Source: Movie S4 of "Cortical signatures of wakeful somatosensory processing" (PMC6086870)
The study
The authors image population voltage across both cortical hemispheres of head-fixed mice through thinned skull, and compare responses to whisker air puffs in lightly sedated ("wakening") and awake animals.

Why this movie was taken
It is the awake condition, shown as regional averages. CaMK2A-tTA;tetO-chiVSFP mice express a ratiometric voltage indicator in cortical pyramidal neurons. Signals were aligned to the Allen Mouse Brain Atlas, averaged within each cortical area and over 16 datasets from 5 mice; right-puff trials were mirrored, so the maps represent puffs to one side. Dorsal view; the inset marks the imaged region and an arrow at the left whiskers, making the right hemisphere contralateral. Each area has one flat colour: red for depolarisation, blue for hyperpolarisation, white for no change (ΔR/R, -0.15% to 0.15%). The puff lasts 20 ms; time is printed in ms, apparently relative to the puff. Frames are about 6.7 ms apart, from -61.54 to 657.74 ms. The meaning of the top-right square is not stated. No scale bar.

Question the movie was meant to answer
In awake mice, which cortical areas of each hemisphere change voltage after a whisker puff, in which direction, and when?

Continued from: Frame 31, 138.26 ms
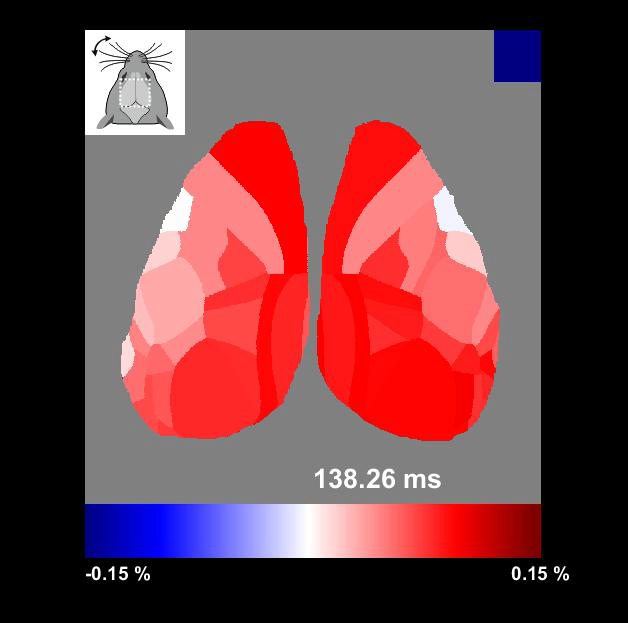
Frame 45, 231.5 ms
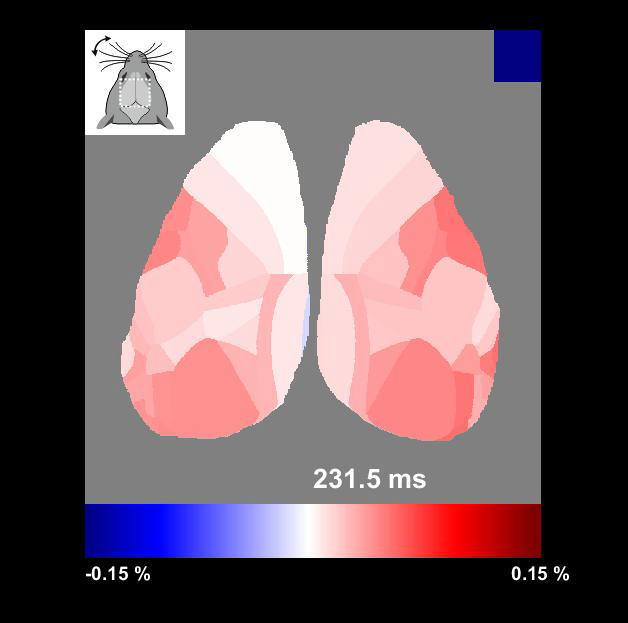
The midline network has largely wound down, leaving activity mainly in visual cortex and anterolateral somatosensory cortex. Pyramidal neurons in secondary motor and medial retrosplenial cortex repolarise steadily to near baseline, so frontal activity outlasted the retrosplenial peak only briefly. Secondary motor cortex also loses its ipsilateral lead, ending lower on that side. Primary visual cortex holds out longer: contralaterally it stays strong past 170 ms, and the visual area lateral to it even rises first, before both decline. Their persistence supports local recurrence or separate thalamic input.

The probable face and mouth areas do the reverse, changing from near baseline to clear depolarisation by about 200 ms in both hemispheres, then holding, while neighbouring forelimb cortex largely keeps its level. This is more than lost inhibition would readily explain; sensory feedback from face or forelimb movement is a plausible guess, though no behaviour is shown.

Contralateral barrel cortex keeps falling, and the two barrel fields become nearly equal, so the whisker-side bias there has almost gone.

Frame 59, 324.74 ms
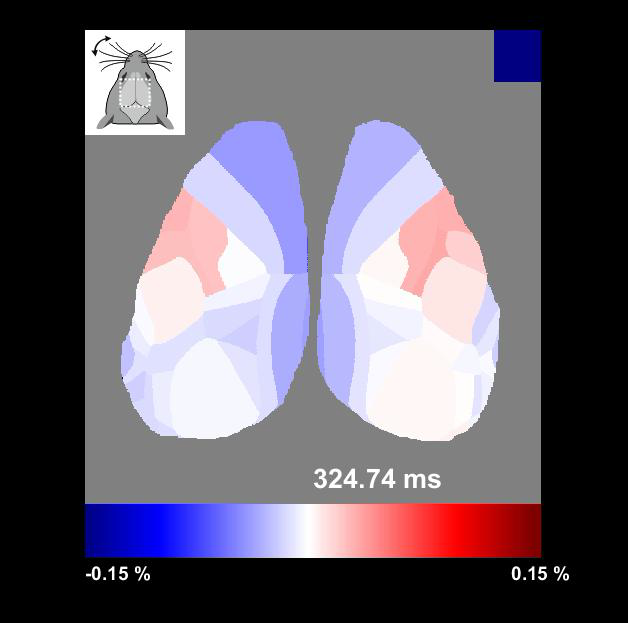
The midline network has overshot its baseline and is now hyperpolarised on both sides. Pyramidal neurons in secondary motor and medial retrosplenial cortex cross below zero ipsilaterally first, by about 245 to 265 ms, then keep falling steadily in both hemispheres; primary motor cortex follows later and less deeply. The areas that depolarised together after 85 ms thus undershoot together, perhaps through slow inhibition, after-hyperpolarisation or withdrawal of the shared drive. At this delay, residual blood-flow signal could also contribute despite the ratiometric readout.

Primary visual cortex loses its late depolarisation and ends near baseline, slightly higher contralaterally, while the posterior parietal and trunk regions slip below zero. Barrel cortex falls too on both sides, losing most of what little depolarisation remained, but only about a third as far as secondary motor cortex, and it ends just above baseline, so the decline is not a uniform offset.

Forelimb and anterolateral face cortex weaken but remain the most depolarised. Contralaterally, the rear face area falls faster than forelimb cortex, which would fit persisting limb-related feedback, although the movie shows no movement.

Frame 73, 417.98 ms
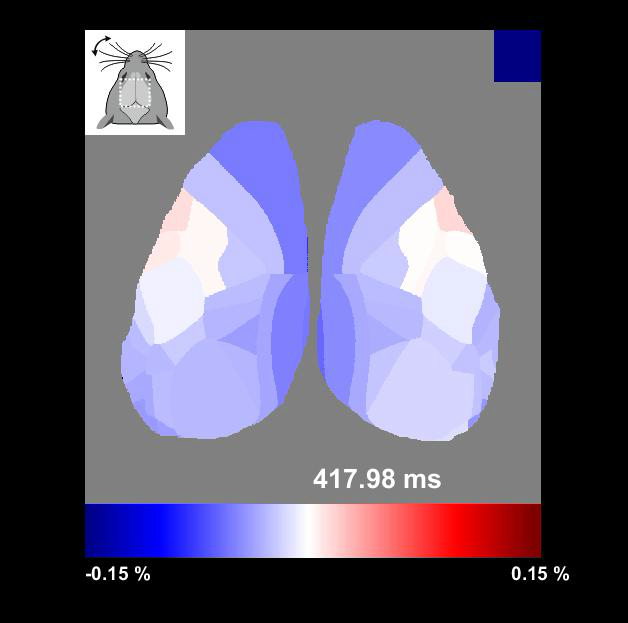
Hyperpolarisation is now spreading from the midline network into most of the dorsal cortex. Pyramidal neurons in secondary motor and retrosplenial cortex keep falling and remain lowest, slightly more so ipsilaterally. Hindlimb, trunk, posterior parietal and primary visual cortex move clearly below zero on both sides. Both barrel fields, which had ended just above zero before, now drop clearly below baseline by about 385 to 405 ms, and the contralateral one ends marginally lower, so no depolarising whisker-side bias remains.

Forelimb cortex loses most of its depolarisation in both hemispheres, while the front face or mouth area declines less and becomes the most depolarised. This weakens my suggestion of persisting limb feedback; mouth or face input is at least as plausible.

Because so many areas fall together, a common process probably adds to local circuit effects: withdrawn thalamic or neuromodulatory drive, or slow inhibition. Residual blood-flow signal is also harder to exclude at this delay, and voltage alone cannot separate these.

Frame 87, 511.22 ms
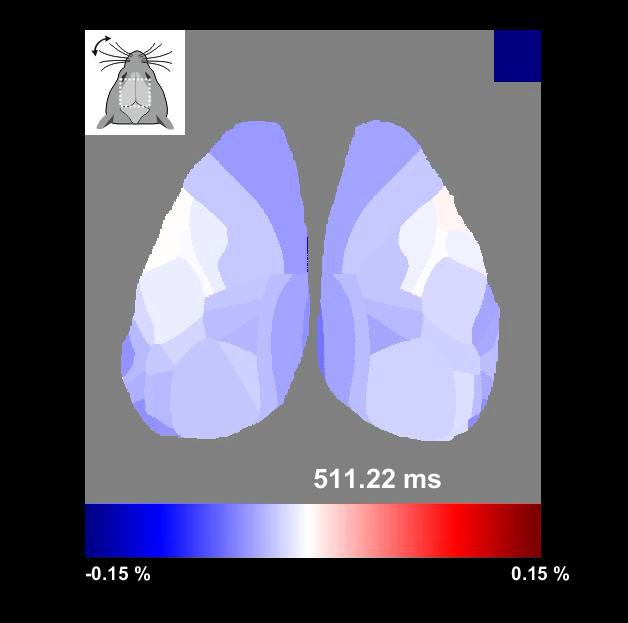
The midline network has passed its deepest hyperpolarisation and is recovering. Pyramidal neurons in secondary motor and retrosplenial cortex bottom out at about 430 to 465 ms, then rise back toward baseline in both hemispheres, most clearly after about 465 ms, though they remain among the lowest areas. Slow inhibition or after-hyperpolarisation wearing off, or returning background drive, would fit.

Lateral somatosensory cortex is still moving the other way. Forelimb cortex slips below zero on both sides, and the front face or mouth areas lose their remaining depolarisation ipsilaterally and most of it contralaterally. The contralateral barrel field also falls further and is now lower than its ipsilateral partner, perhaps a small local after-effect of its stronger early response. Ipsilateral primary visual cortex eases slightly upward while its partner holds.

The cortex is therefore converging on a modest hyperpolarisation. These opposite trends weaken my suggestion at 417.98 ms of one common process, unless it acts with different timing in each area.

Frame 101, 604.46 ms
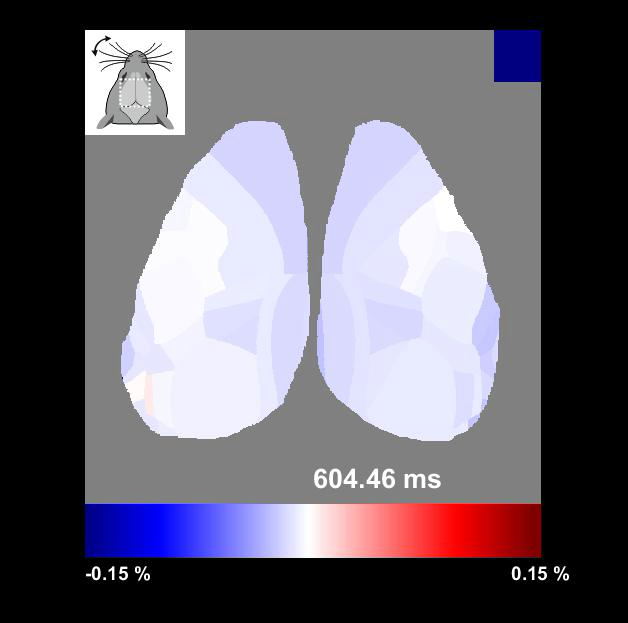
The cortex is returning to baseline as hyperpolarisation lifts from nearly all areas together. Retrosplenial pyramidal neurons depolarise steadily through the whole interval, whereas secondary motor cortex recovers only a little until about 545 ms and then rises faster; both do so almost equally in the two hemispheres, though they remain among the lowest large areas. Primary motor, limb and barrel cortex rise too, with forelimb cortex reaching about zero. Slow inhibition or after-hyperpolarisation wearing off, or returning background drive, fits; recovery of residual blood-flow signal could also contribute.

The front face or mouth areas end close to baseline after slipping slightly, so a uniform offset is unlikely. The otherwise shared recovery makes a common process more plausible again than I judged at 511.22 ms.

Ipsilateral primary visual cortex recovers faster and overtakes its partner, while contralateral barrel cortex also stays slightly lower. This broader lag weakens my idea of an after-effect local to barrel cortex. The slight depolarisation at the ipsilateral posterolateral edge is probably spontaneous activity or edge noise.

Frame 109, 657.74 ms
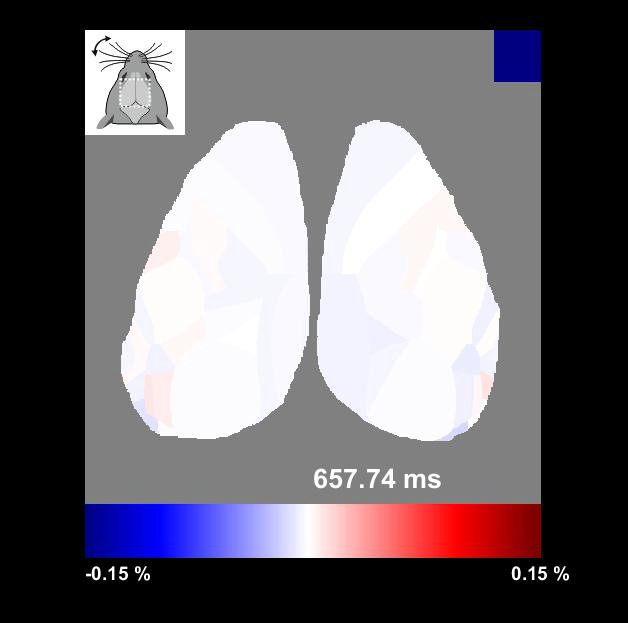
The cortex has essentially returned to its resting balance. Secondary motor and retrosplenial pyramidal neurons depolarise steadily until only a trace of hyperpolarisation remains, slightly more in the contralateral hemisphere, where the posterior parietal region also lags. Primary motor and both primary visual areas reach about zero. Slow inhibition or after-hyperpolarisation has probably worn off and background drive resumed. Stimulus-evoked blood-flow changes in mouse cortex typically unfold over a second or more, so this full recovery makes them less likely to be the main cause of the undershoot, though voltage maps alone cannot exclude a contribution.

Both barrel fields end equally close to baseline, and primary visual cortex evens out too, so the contralateral lag I noted at 604.46 ms was brief in those areas and is weak evidence for a lasting after-effect of the whisker response. Forelimb cortex ends marginally above zero on both sides, no more than the pre-puff offsets, and the lateral edge patches keep fluctuating, consistent with residual spontaneous activity or noise.

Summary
Whisker afferents cross in the brainstem and relay through thalamus to the opposite barrel cortex; this anatomy is known from other work. Here, chiVSFP reports mainly subthreshold population voltage in pyramidal neurons. Before the puff, the cortex is near baseline. Contralateral barrel cortex starts to depolarise at 25 ms, is strongly depolarised by 31.7 ms and reaches the top of the scale around 38-45 ms, while the ipsilateral barrel field responds weakly, about one frame later, and is back at baseline by 65 ms. Frontal motor cortex dips bilaterally at about 45-65 ms. A second, nearly symmetric response then builds in retrosplenial, secondary motor and visual cortex, with retrosplenial cortex peaking at about 105 ms. A shared thalamic or neuromodulatory drive, or movement, probably contributes. In the companion movie of lightly sedated mice, these areas are instead hyperpolarised at 78 ms, which suggests the second response depends on wakefulness. The midline winds down as visual cortex holds on and probable face areas turn from hyperpolarised to depolarised by about 200 ms. Most areas then undershoot, the midline being lowest at about 430-465 ms, and the cortex is near baseline by 657.74 ms.

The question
Contralateral barrel cortex and its lateral neighbours depolarise first and most (25-45 ms); ipsilateral barrel cortex depolarises weakly. At 65 ms, motor cortex and most of the probable face areas are hyperpolarised bilaterally, while retrosplenial cortex is depolarising. By 111.62 ms nearly all areas are depolarised except the ipsilateral and front contralateral face areas. At 231.5 ms visual and anterolateral cortex lead on both sides; by 417.98 ms most areas are hyperpolarised, and by 657.74 ms they have recovered. The movie answers direction and timing clearly for large areas, but only partly overall: area names are inferred, small edge areas fluctuate, early peaks saturate, averaging within an area can hide opposite signs, as in primary motor cortex at 78 ms, and no variability between mice, statistics or no-puff control is shown.

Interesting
1. Secondary motor cortex reverses from hyperpolarised at 65 ms to depolarised by 84.98 ms on both sides. In the companion pixel map, hyperpolarisation persists in anterolateral frontal cortex while the medial part depolarises. In other work, brief optogenetic excitation of barrel cortex evokes excitation, then inhibition, then rebound in whisker motor cortex before whisking [PMC5196025], so a similar sequence may act here. The reversal is clear; its cause is uncertain. Record interneurons and pyramidal neurons there with whisker video, and silence barrel cortex.

2. Probable face and mouth areas stay hyperpolarised while the midline peaks, then depolarise by about 200 ms. Surround inhibition followed by feedback from facial movement could explain this. The sign change is convincing, the mechanism a guess. Sort trials by face movement and block facial motor output.

3. The posterolateral patches respond bilaterally and outlast the falling barrel response contralaterally, at 65 ms for example. They may be auditory, driven by puff noise, though secondary somatosensory input or edge artefact is possible. They do not share one time course, the patch just behind secondary somatosensory cortex fading before those farther back. Confidence is low to moderate. Direct the puff away from the whiskers, mask its sound, and map the areas with tones.

